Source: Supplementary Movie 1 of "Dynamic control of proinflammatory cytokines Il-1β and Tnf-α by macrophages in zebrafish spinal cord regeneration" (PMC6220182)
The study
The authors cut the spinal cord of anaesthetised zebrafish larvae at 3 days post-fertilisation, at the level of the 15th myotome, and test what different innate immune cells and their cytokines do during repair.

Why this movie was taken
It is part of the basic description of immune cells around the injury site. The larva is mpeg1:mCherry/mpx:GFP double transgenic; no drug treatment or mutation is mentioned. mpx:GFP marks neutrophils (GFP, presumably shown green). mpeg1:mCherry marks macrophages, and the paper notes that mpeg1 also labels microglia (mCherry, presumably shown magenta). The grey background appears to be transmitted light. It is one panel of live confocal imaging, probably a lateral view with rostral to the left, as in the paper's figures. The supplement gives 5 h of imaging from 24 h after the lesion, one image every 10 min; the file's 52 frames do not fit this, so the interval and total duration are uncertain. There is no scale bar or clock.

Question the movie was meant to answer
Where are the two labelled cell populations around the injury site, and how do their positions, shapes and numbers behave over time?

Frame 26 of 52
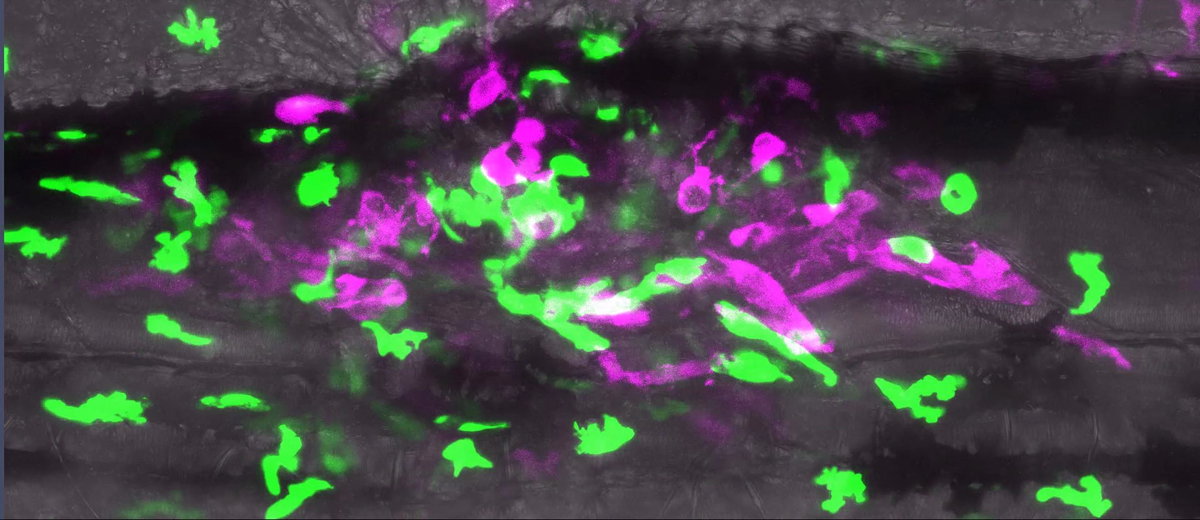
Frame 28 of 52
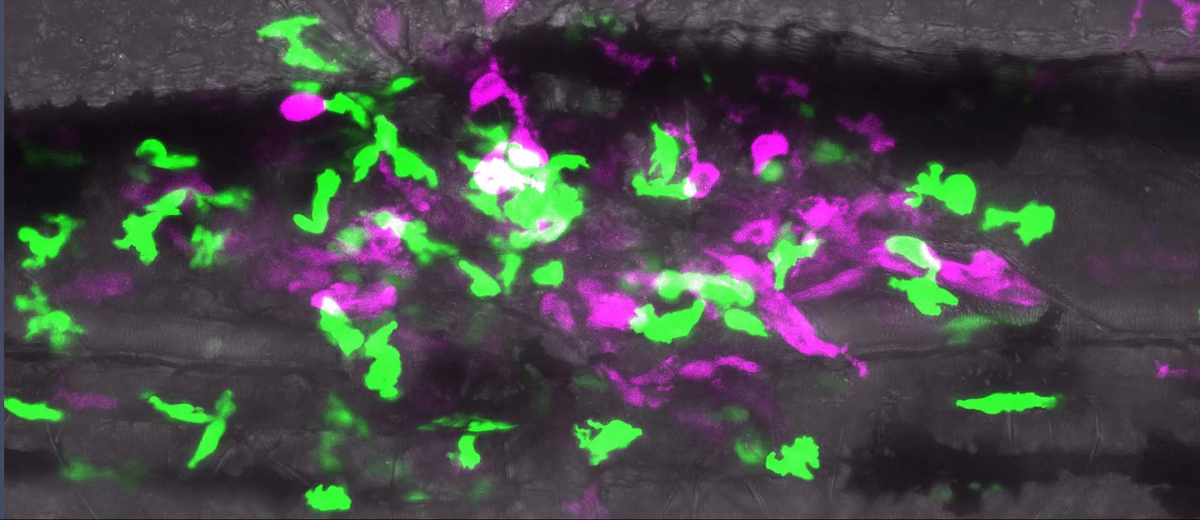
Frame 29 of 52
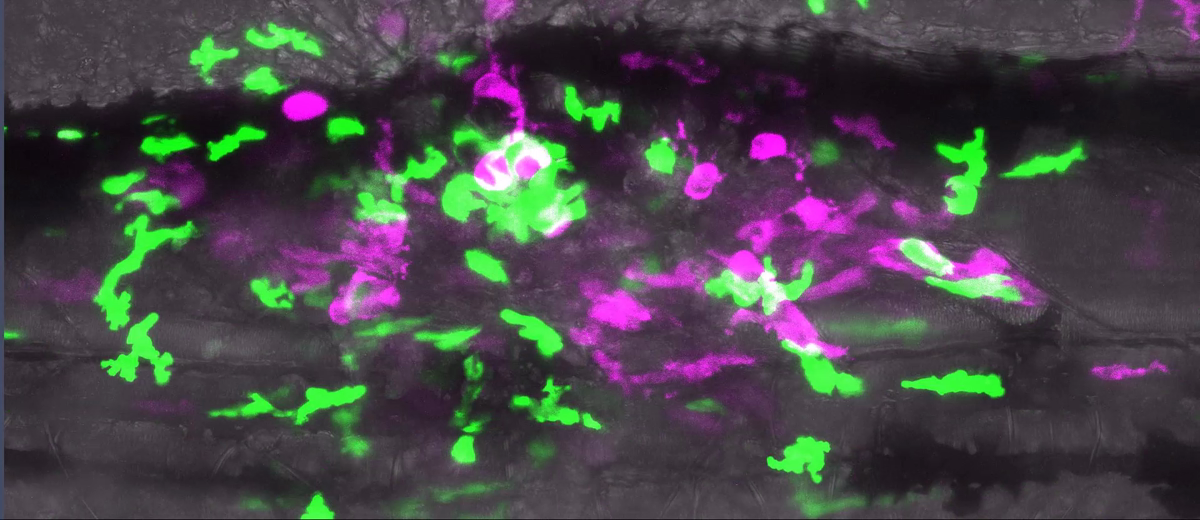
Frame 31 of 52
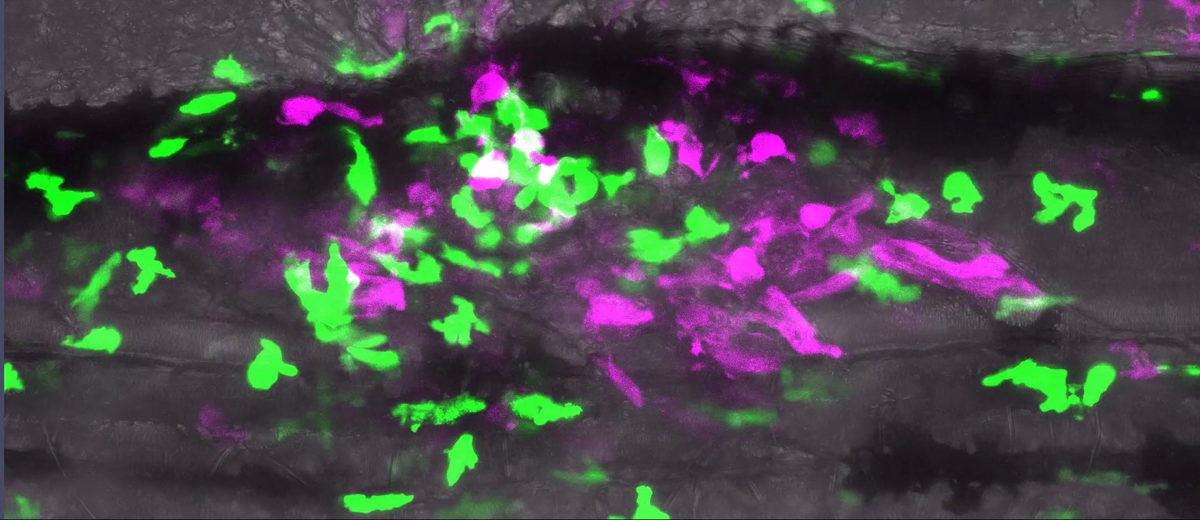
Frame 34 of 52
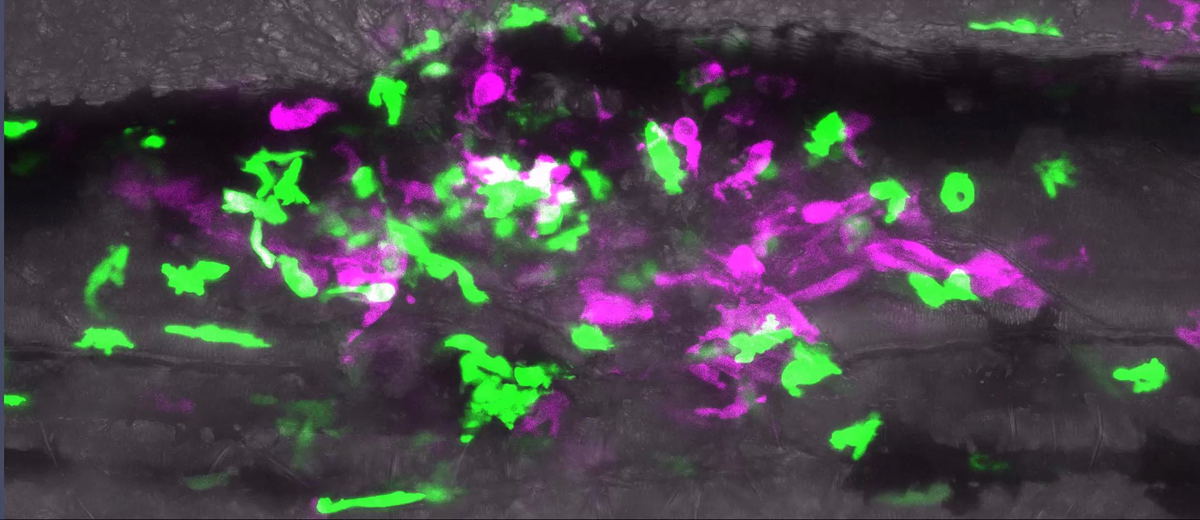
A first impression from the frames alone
Neutrophils swarm repeatedly at one macrophage-centred spot long after the acute phase. Neutrophils build a cluster around the same dorsal macrophages from about frame 22. They encircle one macrophage (frame 25), loosen (31), tighten again (33-35), disperse by 37-38, then partly re-form as a crescent and compact bodies at 40-42. The frame 8 knot, by contrast, was gone by frame 9. In other wounds, neutrophil clusters are self-amplifying and relay attractants such as LTB4. Repeated return to one spot nominally a day after injury suggests a lasting focus, perhaps dying cells, leaking tissue or the macrophages themselves. The frames show the recurrence; the cause is inference.

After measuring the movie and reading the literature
One long neutrophil swarm beside macrophages in cord wound
In one injured zebrafish larva, a single lasting pile-up of neutrophils (1 event, about 13 frames) forms at the spot in the spinal cord wound where macrophages also gather most strongly, and the macrophages remain after most neutrophils leave; what draws either cell there was not tested.

What could not be tested comes first. There is no death, leakage or LTB4 signal, no depth, no trackable cells and no second larva with labelled neutrophils. Everything below is one event in one animal.

The cluster is real. In the dorsal lesion core, neutrophils fill a patch about 90 pixels wide above the core's 95th percentile in 13 of 13 frames from 24 to 36. Of 8 separated sites only this one has a 12-frame mean above 0.5 (0.80; next 0.49), and it stands out in 9 of 9 threshold and radius settings. Signal is held from frame to frame far more than elsewhere. Drift and repeated frames do not explain it.

The repetition is overstated. At frame 31 the amount of neutrophil signal is unchanged and has only spread. The swarm grows from a clump near frame 18 and dissolves at 36-38. A few cells return at 39-42, which 1-7% of distant sites match.

Macrophages share the focus. They first appear there with the neutrophils at frames 17-19, and their later gain is larger than at every distant core site, at 3 of 3 thresholds. In 6 to 9 of 14 late frames they are at least as abundant as during the swarm while neutrophils are back in the ordinary range. So macrophage presence alone does not hold neutrophils, and other bright macrophages carry no neutrophil excess. Against a takeover that ends the swarm, the two time courses are almost uncorrelated at all lags (r at most 0.21), and neither cell is shown to lead. One round GFP body against or inside vacuole-bearing macrophages in frames 42-47 hints at clearance but does not show it; double-labelled cells are known.

The stage is uncertain. The stated 5 h at 10 min and the Methods' 19 h from 6 hpl both misfit 52 frames. My rough neutrophil count exceeds Fig. 1 at 24 hpl, but Supplementary Fig. 12 implies about 24 per fish then, so cell number does not decide it.

The best explanation is an ordinary persistent swarm at local damage that also gathers macrophages; the damage is inferred from dying cells known in this lesion at 1 dpl. The nearest opened paper reports persistent and re-forming swarms in zebrafish tail fins; another notes macrophages at the end of swarms. No source figure or passage I opened describes this cluster. What is left as new is one example in spinal cord. Z-stacks, one-minute imaging, a death reporter and local macrophage removal would decide the cause.

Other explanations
1. The macrophages themselves are the attractant centre. Likelihood about 13%. FOR: green around focus macrophages is 0.53 in frames 22-36 versus 0.13 around other core macrophages; the only swarm is at the site of largest macrophage gain. AGAINST: other core macrophages (n = 696 blob-frames, not independent cells) carry no neutrophil excess over time shifts (0.173 vs 0.158-0.176); macrophages stay while neutrophils leave (6-9 of 14 late frames). Presence is not sufficient; a short-lived macrophage signal is not excluded, and no ablation was done.
2. Chance crowding or projection overlap. Likelihood about 8%. FOR: depth unknown; site selected after viewing. AGAINST: 1 of 8 sites stands apart, in 9 of 9 settings. Neutrophils and macrophages could still lie at different depths.
3. A physical pocket or passage. Likelihood about 6%. FOR: fixed place; disc 0.42-0.63 in frames 1-5. AGAINST: 0.05 at frame 15, 0.21 at 38, 0-0.18 at 49-52.
4. Phototoxicity. Likelihood about 3%; no direct evidence either way.
Pioneer neutrophil: a rounded GFP cell near the site in frame 20 is a lead only, not tracked.

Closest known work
Nearest: PMC8298094 (opened): larval zebrafish tail-fin swarms; 50% of larvae persistent, 14% transient with dissipation and re-formation. Same: mpx:GFP, growth, hours-long persistence, dissolution, re-formation. Differs: tail fin, first 6 h, centre is a pioneer neutrophil, no macrophages in the passages read. Left as new: 1 example in a cord lesion with macrophages gathering and remaining at the site.
PMC7372224 (opened): swarms need contact with necrotic tissue and connexins; notes that monocyte/macrophage recruitment correlates with the end of swarms in mice and that macrophages can cloak damage. Same: idea of macrophages at the end. Differs: early fin wound, mechanism tested.
PMC6856356 (opened): Cxcr1 clustering, Cxcr2 dispersal at wounds. Differs: no macrophage centre in passages read.
PMC7604347 (opened): heart injury to 24 hpi, same two markers, neutrophil swarming and macrophage accumulation, but no notable neutrophil-macrophage interaction in n = 6; reports mpx+mpeg1+ cells, a caveat for white cells here.
PMC6124908 (opened): macrophages needed for neutrophil resolution at 24 hpi in the tail fin.
PMC13560386 (opened): larval cord injury; macrophages phagocytose ablated neutrophils; no swarm in the passages found.

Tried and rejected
Repeated swarming: rejected at frame 31; weak at 39-42. General attraction to bright macrophages: no excess around other core macrophages, while the same measure gives 0.53 at the focus. Macrophages ending the swarm by time course: not supported (r -0.04 to 0.21). Who leads: undecided (change correlation 0.35-0.50 at +1 frame but also 0.27-0.31 at -1). Time shift at the focus itself: uninformative (0.42 vs 0.28-0.41). Drift and repeated frames: rejected. Inward tracks: not run, field overlap 0.18 prevents linking. Depth: not testable. Movie 2: no neutrophil label. Stage by cell number: unresolved, because Fig. 1 and Supplementary Fig. 12 imply different 24 hpl totals.

